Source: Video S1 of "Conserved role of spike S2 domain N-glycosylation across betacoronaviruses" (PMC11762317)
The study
The authors change asparagine to glutamine at five "stem" N-glycan sites of SARS-CoV-2 spike (N1098, N1134, N1158, N1173, N1194), singly and in combination, and test what these glycans do in spike expression, receptor binding, cell-cell fusion and viral entry.

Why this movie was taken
It is the reference condition of a cell-cell fusion assay; other videos show glycan mutants and a no-spike control. Human 293T donor cells were transfected with parent spike (full-length, D614G, C-terminal Flag tag, all five stem sites intact), labelled with the green dye CMFDA, trypsinised and added onto a monolayer of unlabelled 293T cells stably expressing human ACE2, the spike receptor. Green marks dye from the donor cells; the grey image shows all cells. Single panel, Incucyte live imaging started right after mixing, one frame every 2 h, printed clock from 0 to 24 h. Field 1.75 x 1.29 mm; scale bar 400 µm.

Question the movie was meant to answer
Do the spike-expressing and ACE2-expressing cells fuse, and if so when, where and over how much of the field during 24 h?

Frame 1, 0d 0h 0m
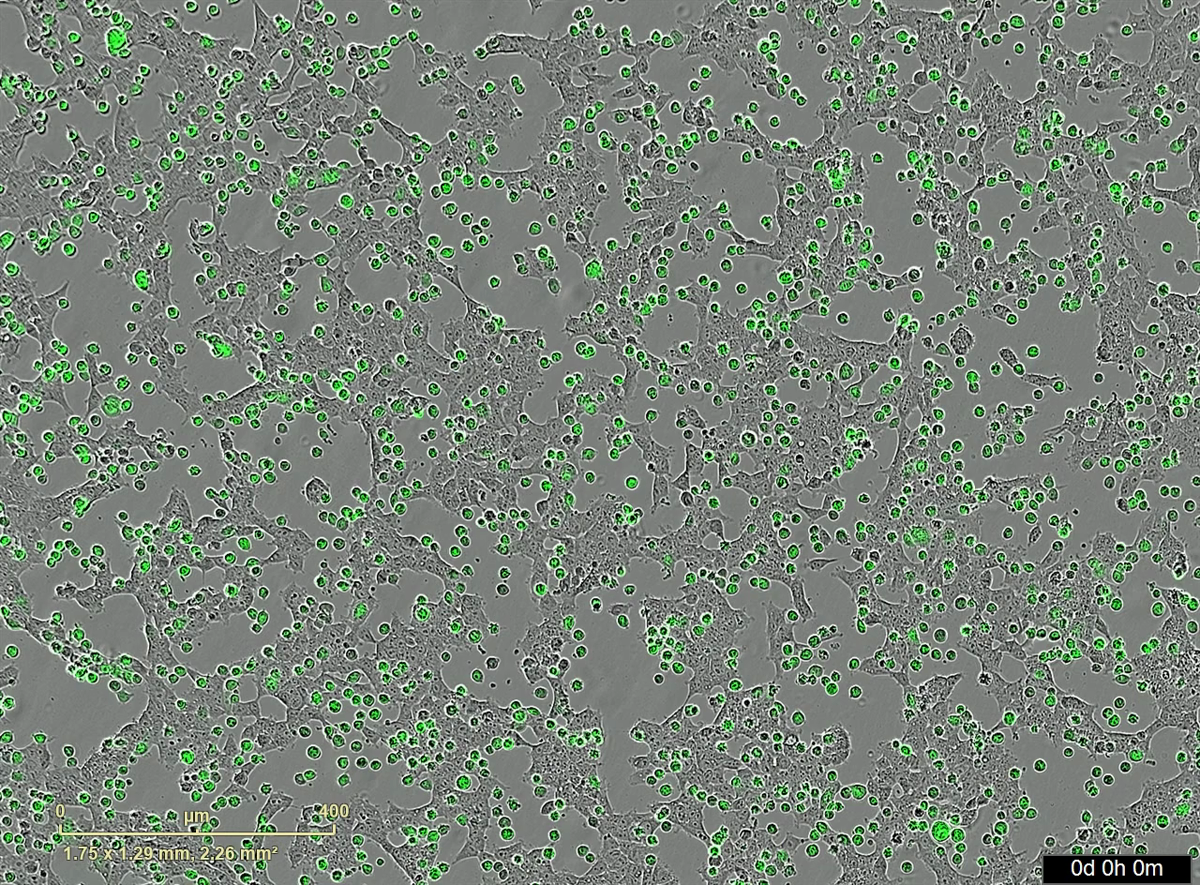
Two human 293T populations have just been brought together, and most are still separate cells. The donors carry spike on their surface and CMFDA in their cytoplasm; the acceptors display ACE2 and carry no dye. In other work, furin cuts spike during its transport to the surface, ACE2 binding loosens the S1 cap, and a further cleavage frees S2 to insert its fusion peptide into the neighbouring membrane. S2 then folds back into a six-helix bundle, pulling the membranes together until a pore opens. The stem glycans lie on the part of S2 near the membrane that takes part in this refolding, and here all five sites are intact, so this run sets the reference. Fusion should let dye spread into unlabelled cytoplasm and merge cells into multinucleated syncytia.

At this moment most donors are compact spheres roughly 15–20 µm across, still rounded from trypsinisation, with dye confined inside each one. Many have settled on the acceptors, where spike can meet ACE2, but others sit on bare plastic in the gaps of the patchy monolayer. The spread acceptors are largely dye-free. A few larger or diffuse dye patches could be clumped or flattened donors, or very early fusion; one frame cannot separate these.

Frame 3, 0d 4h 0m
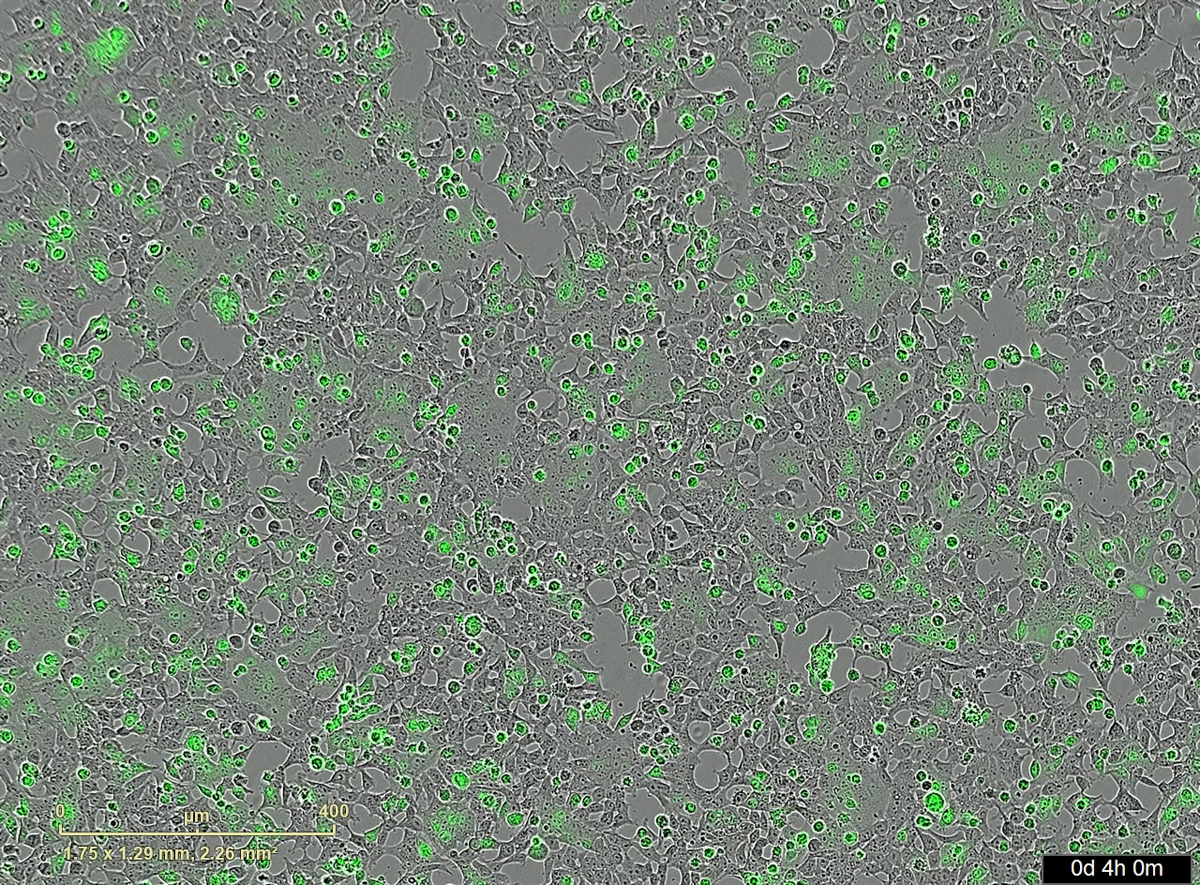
Spike and ACE2 are now fusing cells across much of the field. By 2 h faint dye has already spread through patches up to about 100 µm wide that hold several dark, nucleolus-like spots, and by 4 h several are smooth sheets roughly 100–200 µm across with few internal cell borders. A single flattened 293T cell spans only a few tens of micrometres, so donor spreading alone cannot explain these sheets; in the paper's no-spike run, donors flatten over the same hours without making them. They are most likely young syncytia, dim because a few donors' CMFDA is now diluted through many acceptors' cytoplasm. Such an early start fits spike that reached the acceptors already at the surface. The movie does not report its cleavage, but in other work most spike made in 293T cells is furin-cut, although fusion does not strictly need furin [PMC7861537]. 293T cells have little TMPRSS2, so another protease, perhaps a surface metalloprotease such as ADAM10 [PMC9171409], probably makes the final S2 cut.

Meanwhile many donors have attached and flattened, helping fill the monolayer's gaps and bringing more membranes into contact. Fusion is still patchy: many donors stay round, bright and separate, perhaps carrying too little spike or lacking a firm ACE2 contact, and many spread cells remain individual.

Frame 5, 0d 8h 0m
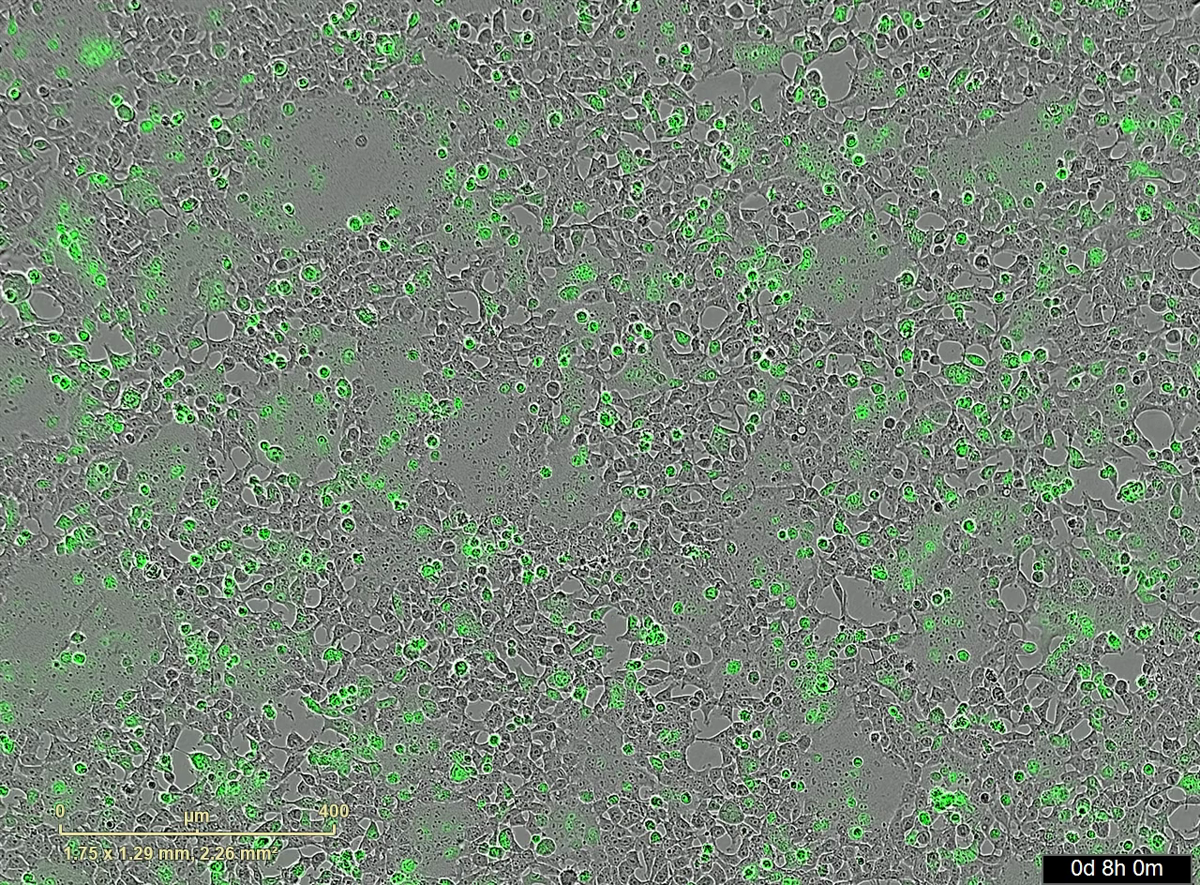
The young syncytia are growing by absorbing their neighbours. The dim sheets seen at 4 h have widened through 6 h, and the largest now span about 200–300 µm, occupying ground where individual cells had been distinguishable. Once donor and acceptor membranes merge, spike can probably spread across the shared surface, so the syncytium's rim can fuse with the next ACE2-bearing cell. Continued spike synthesis may add to this, and some widening could be simple spreading.

Inside these sheets cell outlines are largely gone and the cytoplasm is broad and flat, sprinkled with small dark granules, perhaps nucleoli or vesicles; the true gaps are clean and sharply edged. Several syncytia are losing visible dye as they enlarge, and one near the middle of the field is almost dye-free. Dilution probably explains most of this, with some dye loss possible, so dye brightness now underestimates fusion. Growth remains uneven: compact donors and single cells persist between the syncytia.

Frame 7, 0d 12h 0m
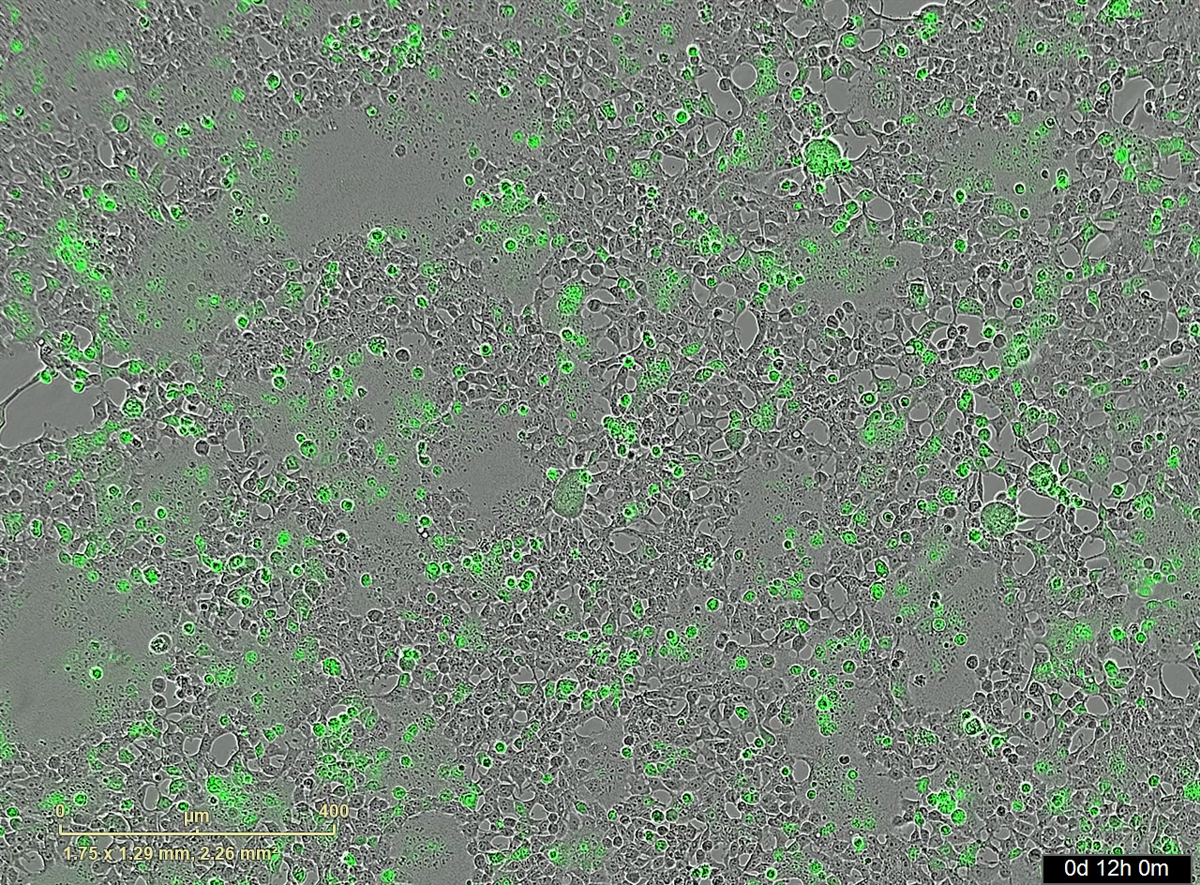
Some syncytia have begun to contract, while others stay flat and rearrange their contents. The first, in the upper right, had already drawn in along a taut edge beside a fresh gap by 10 h, and by 12 h it is a compact, dye-dense ball. Near the middle of the field, a dim, dye-bearing sheet still spread at 10 h has pulled into a dense body about 50–80 µm long by 12 h, with thin fibres still tethering it to its surroundings, and another round body now stands beside the right-hand gaps. Actomyosin tension has probably overcome adhesion to the plate, and thicker cytoplasm would brighten the dye without any new dye. At the left edge, a smooth sheet has given way to a sharply bordered gap crossed by a taut strand, consistent with detachment or retraction; nothing here reports death.

In the largest flat syncytia, the central zones have become smoother, with dark granules ringing them, some in radial rows. Nuclei or organelles are probably being moved along a shared cytoskeleton. The outer borders have widened only modestly, and many single cells remain unfused.

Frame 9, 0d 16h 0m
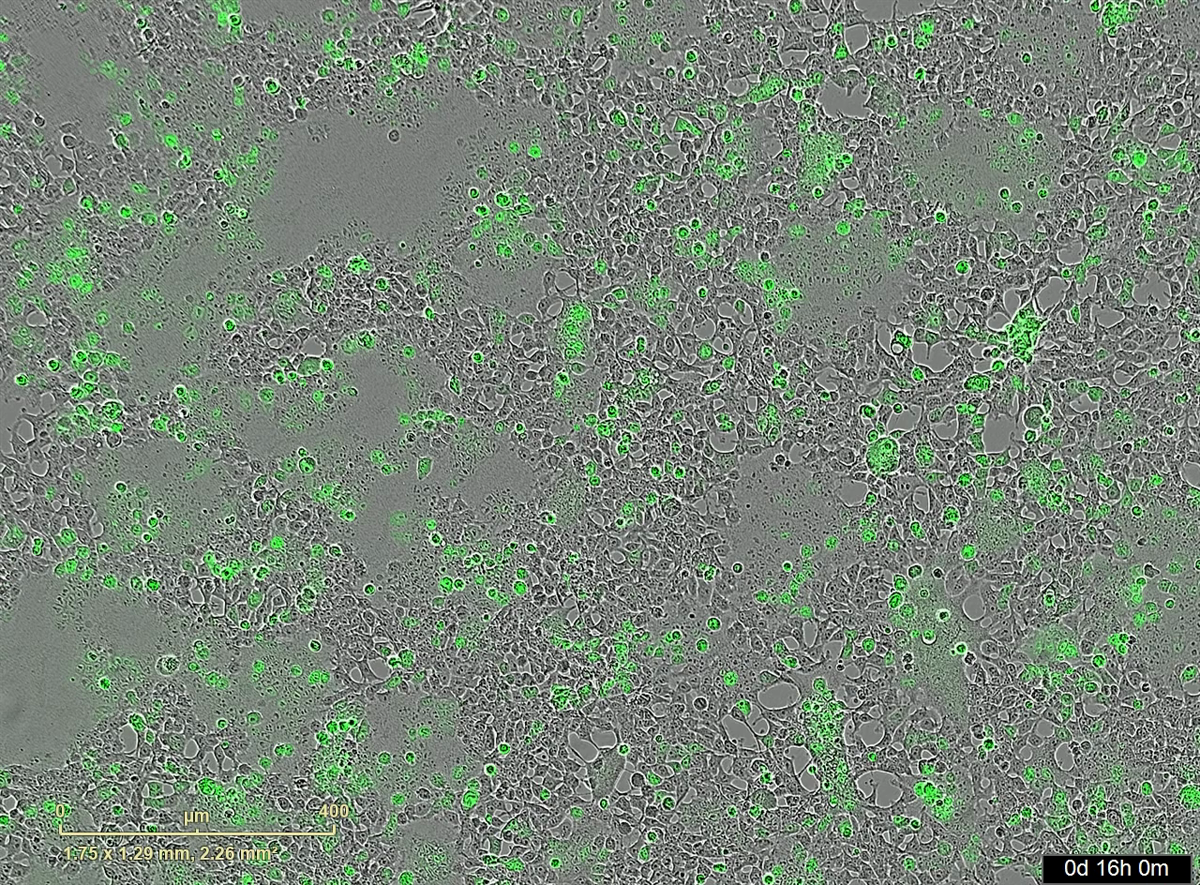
The contracted syncytia have proved able to relax. The dense body in the upper right, the one beside the right-hand gaps and the one at mid-field all flattened in place by 14 h into granular, dye-bearing patches. Two other small, dim round bodies, one beside the upper-right gap and one below mid-field, stood out at 14 h and were flat again by 16 h. Meanwhile a long dye-rich strip in the right half, still extended at 14 h, pulled into a spiky, tethered mass by 16 h, and another rounded body appeared below it. Contraction is therefore local, at least partly reversible and often over within a few hours, probably a shifting balance between actomyosin tension and adhesion. The left-edge gap has also narrowed and is largely covered again, much of it by individual spiky cells that moved in.

The flat syncytia continue to expand and clear their centres. The upper-left smooth zone has broadened to about 300 µm, and smooth areas left of mid-field now nearly meet, suggesting that neighbouring syncytia are joining. Granules remain mostly around these zones, consistent with continued sorting of nuclei or organelles. Many unfused cells persist.

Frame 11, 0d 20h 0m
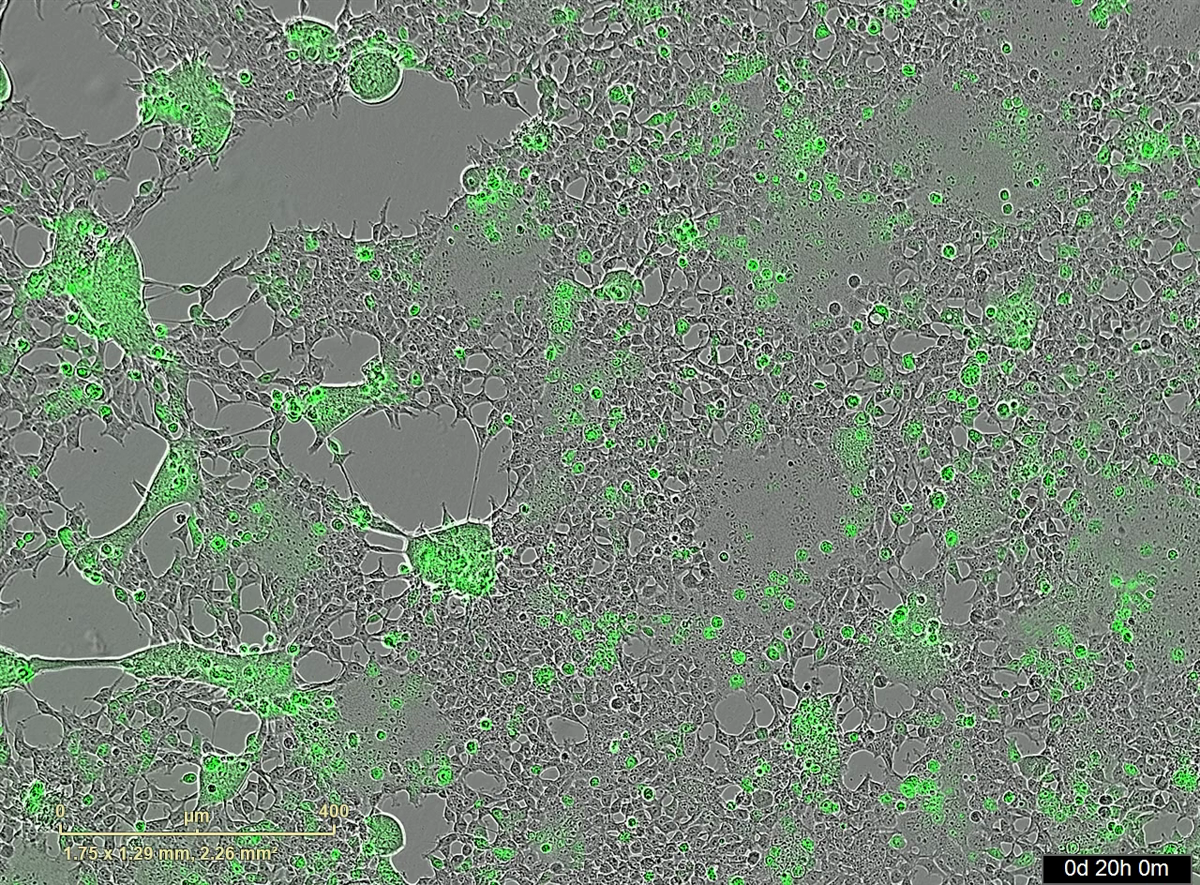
The largest syncytia have torn open at their thin, granule-poor centres and pulled together. By 18 h two of the left-half sheets had round, smooth-rimmed holes roughly 170–200 µm wide, with smaller holes beside them, while the lower-left sheet was still whole but its dye had brightened about twofold, as if it was already drawing in. By 20 h all of these, and others along the left side, had become dense bodies and taut straps, some over 100 µm across, beside bare plastic that now makes up nearly a fifth of the left half. With no cell borders to stop it, a hole can probably widen under actomyosin tension through the whole shared cytoplasm. The collapsed bodies keep their CMFDA, which looks brighter as the cytoplasm thickens, and total dye signal in the left half has not fallen, so their membranes are probably still largely intact; this is retraction rather than proven lysis.

Unfused neighbours stay attached, stretched into spiky shapes and thin strands around the gaps. Syncytia in the right half mostly remain flat, and a mass that contracted there at 18 h had relaxed by 20 h; whether the much larger left-half collapses can relax too is not yet shown. Much of the new bare area was fused cytoplasm, so syncytial area now underestimates past fusion.

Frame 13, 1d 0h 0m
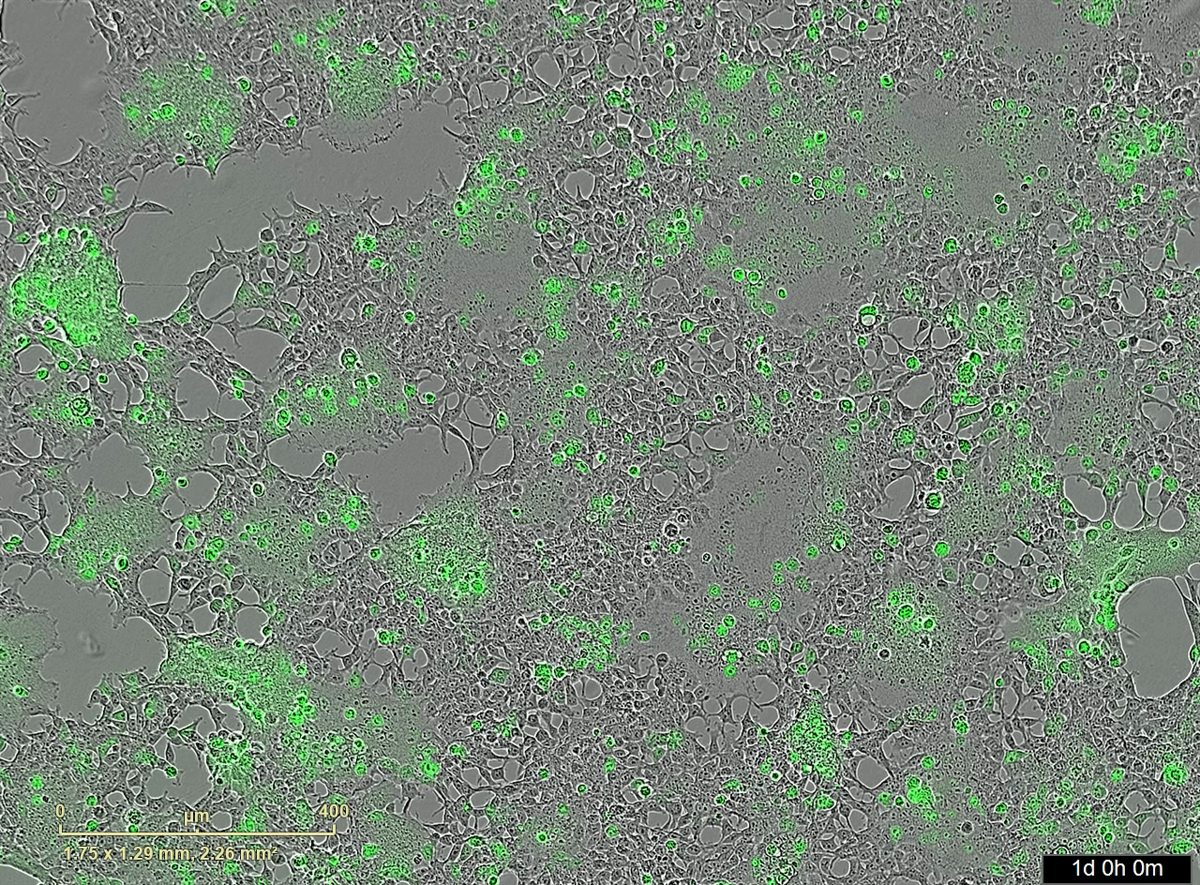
The collapsed syncytia have spread again, showing that they are still alive and able to adhere. The long strap at lower left had let go of its left anchor and bunched up by 22 h, while several other bodies were already loosening. By 24 h most of them, including that one, are flat, granular, dye-bearing sheets about 100–200 µm wide, their broad, finely scalloped margins advancing over bare plastic. This probably takes Rac- and Arp2/3-driven actin growth, new adhesions and an intact membrane. Only the mass at the left edge remains dense; it tightened further by 22 h and is now flattening too. Recovery is partial so far: bare plastic in the left half has fallen only from about 18% at 20 h to 12%, and the largest gaps stay open.

Tearing continues elsewhere: near the right edge, a syncytium still flat at 22 h has pulled into dye-rich straps around a smooth-rimmed hole roughly 120 by 170 µm. Syncytia thus seem to cycle between spreading and contraction, out of step with one another. Parent spike has fused cells across much of the field, but many single cells remain.

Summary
Spike on dye-labelled 293T donors meets ACE2 on unlabelled acceptors. From other work, S2 then refolds and joins the two membranes. At 0 h nearly all donors were separate, rounded cells. By 2 h dye had spread through patches up to about 100 µm wide, and by 4 h smooth sheets 100–200 µm wide, too large for single cells, indicated young syncytia. By 8 h these had absorbed neighbours and reached 200–300 µm, while CMFDA dimmed, probably through dilution. By 12 h granules ringed clear central zones, and from 10 h a few syncytia contracted into dense, tethered bodies, which flattened again within a few hours. From 18 h large left-half syncytia tore at their thin centres, and by 20 h they had pulled into dense bodies and straps, leaving nearly a fifth of the left half bare. By 24 h most had spread again, though much of that area was still bare, while another sheet tore near the right edge. Actomyosin tension working against adhesion probably drives this cycle. Many cells never visibly fused.

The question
Yes: the two populations fuse, though the movie answers only partly. When: fusion is under way by 2 h, unmistakable at 4 h and extensive by 8–12 h; 2 h sampling hides the first pores. Where: syncytia arise at many scattered sites, largest in the left half early on, and later across the right half too. How much: smooth, borderless zones alone grow from roughly 4–8% of the field at 8 h to 8–12% at 16 h; with their granular margins, perhaps a quarter by eye. Dilution hides dye-poor syncytia, and retraction at 20 h removes fused area from view. The 0, 8, 12 and 16 h frames show it best. In the paper's no-spike run no such zones form in 24 h, so fusion depends on spike, although that monolayer started denser. Without a nuclear marker, nuclear number is inferred.

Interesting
1. Collapsed syncytia recover. Bodies dense at 20 h were mostly flat sheets with advancing margins at 24 h, so collapse need not mean death. In other work, spike/ACE2 syncytia of HeLa cells ruptured by pyroptosis, with membranes tending to rupture from about 12 h [PMC8384103]. I am confident of the recovery, less of its cause. Blebbistatin should prevent collapse if myosin II drives it; a membrane-impermeant death dye would test integrity.

2. Large syncytia clear their centres before tearing. At 8–16 h granules surround smooth zones, and holes later opened in such sheets. Sorting of nuclei or organelles may leave the centre thin and weak. The clearing is clear; the link to tearing is tentative. Image nuclear, microtubule and actin markers every few minutes, with nocodazole.

3. Many single cells persist beside syncytia until 24 h. Compact, dye-bright donors fall by about half by 20 h (roughly 620 to 310 in the field) but do not fall below their starting number without spike, so fusion probably consumes many yet not all. The rest may carry too little spike or meet too little ACE2, or the syncytium's surface spike may fall or be occupied by ACE2. Persistence is clear, the cause unknown. Stain surface spike and ACE2 on live cells, or add fresh ACE2 cells at 16 h.

